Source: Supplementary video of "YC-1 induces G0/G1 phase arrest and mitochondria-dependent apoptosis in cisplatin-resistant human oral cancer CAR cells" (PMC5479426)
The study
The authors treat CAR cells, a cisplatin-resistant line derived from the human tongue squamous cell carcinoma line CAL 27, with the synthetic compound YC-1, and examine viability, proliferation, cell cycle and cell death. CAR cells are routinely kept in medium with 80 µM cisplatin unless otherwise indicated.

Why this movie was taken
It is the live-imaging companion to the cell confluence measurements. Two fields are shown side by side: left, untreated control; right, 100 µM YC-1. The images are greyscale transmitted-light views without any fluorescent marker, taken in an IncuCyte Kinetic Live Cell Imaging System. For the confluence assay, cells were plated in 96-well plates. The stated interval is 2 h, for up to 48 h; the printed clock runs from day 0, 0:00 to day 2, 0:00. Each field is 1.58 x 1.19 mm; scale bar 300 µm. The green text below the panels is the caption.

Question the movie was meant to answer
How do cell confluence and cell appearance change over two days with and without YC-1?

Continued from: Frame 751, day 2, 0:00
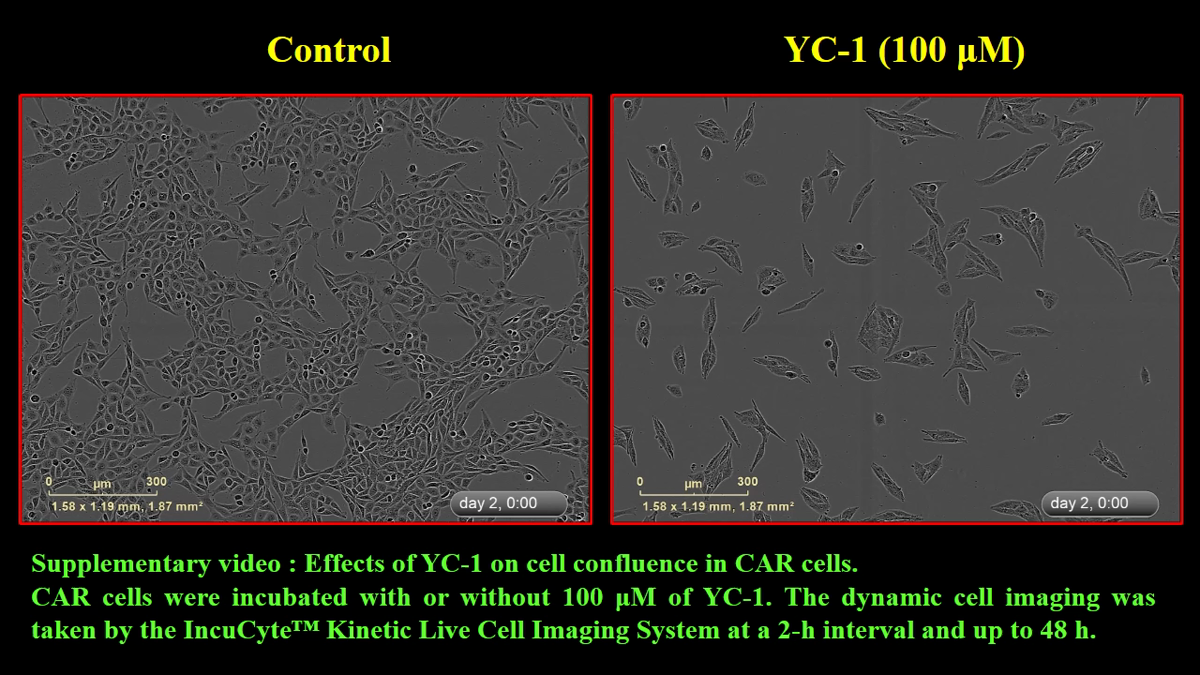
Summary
Confluence in CAR cells depends on integrin adhesion and actin-driven spreading, then on division and cell loss. Both populations begin as sparse, mostly round cells at day 0, 0:00. Control cells stretch out by about 6:00, migrate, and join into chains and islands by 16:00, probably through cadherin contacts. Rounding followed by close pairs suggests division from about 14:00–16:00, clearer by 20:00. Repeated rounding and respreading then turn the islands into a connected but incomplete sheet, with many cells still dividing at day 2, 0:00.

YC-1-treated cells first gather into tight clumps, and most flatten only by 12:00–16:00, as compact, tapered groups that stay close to where they settled. From about day 0, 22:00, cells in several groups round, appear as pairs and flatten back into the group, so some division probably continues. Other cells round for hours or respread singly. No treated group was seen to detach after 14:00. Delayed spreading followed by slow, clustered proliferation, with limited cell loss, best explains their low final coverage.

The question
The movie answers the question clearly for these two fields, but only partly as a test of YC-1's effect. Covered area, estimated from image texture and so slightly inflated by cell halos, rises in the control from about 10% to 63–69%. Under YC-1 it stays near 9% until about 8:00, reaches about 13% at 16:00 and ends near 20%. The contrast opens by 6:00, is twofold at 16:00 and more than threefold at the end. After 16:00 the control nearly triples its area, whereas treated coverage grows by about two thirds, through spreading, cell enlargement, division or a mixture. Control cells become crowded polygons and spindles; treated cells become separate tapered groups, some carrying round bright cells.

A single field per condition, different initial clumping and an uncertain treated starting number limit attribution. Confluence is not cell number, and these unlabelled images cannot identify cell-cycle arrest or exclude apoptosis.

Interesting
First, treated cells spread late but eventually flatten. YC-1 might slow adhesion signalling, or these cells might have been plated later or more clumped. I am confident of the lag, but unsure of its cause. Matched plating, with YC-1 added before or after attachment and paxillin and actin imaging, would test this.

Second, treated groups hold their positions and keep their members packed together while control cells disperse, migrate and link up. Motility may be reduced, or cell–cell cohesion raised, independently of proliferation, although sparse cells also meet less often. Confidence is moderate; single-cell tracking at matched density, with division blocked in controls, would separate these effects.

Third, treated rounding ends in different ways. Some spheres become pairs and flatten, as in division; one large sphere lasted at least four hours and flattened with no visible pair; some isolated cells rounded and respread as one. One group came apart into about five spheres at day 1, 12:00, then became a flat body again by day 1, 20:00, which argues against lethal fragmentation. Slow mitosis, failed cytokinesis and temporary loss of adhesion could each contribute. Confidence is moderate that some divide and low on the rest. Nuclear and membrane reporters with faster imaging, plus a caspase reporter, would distinguish these possibilities.

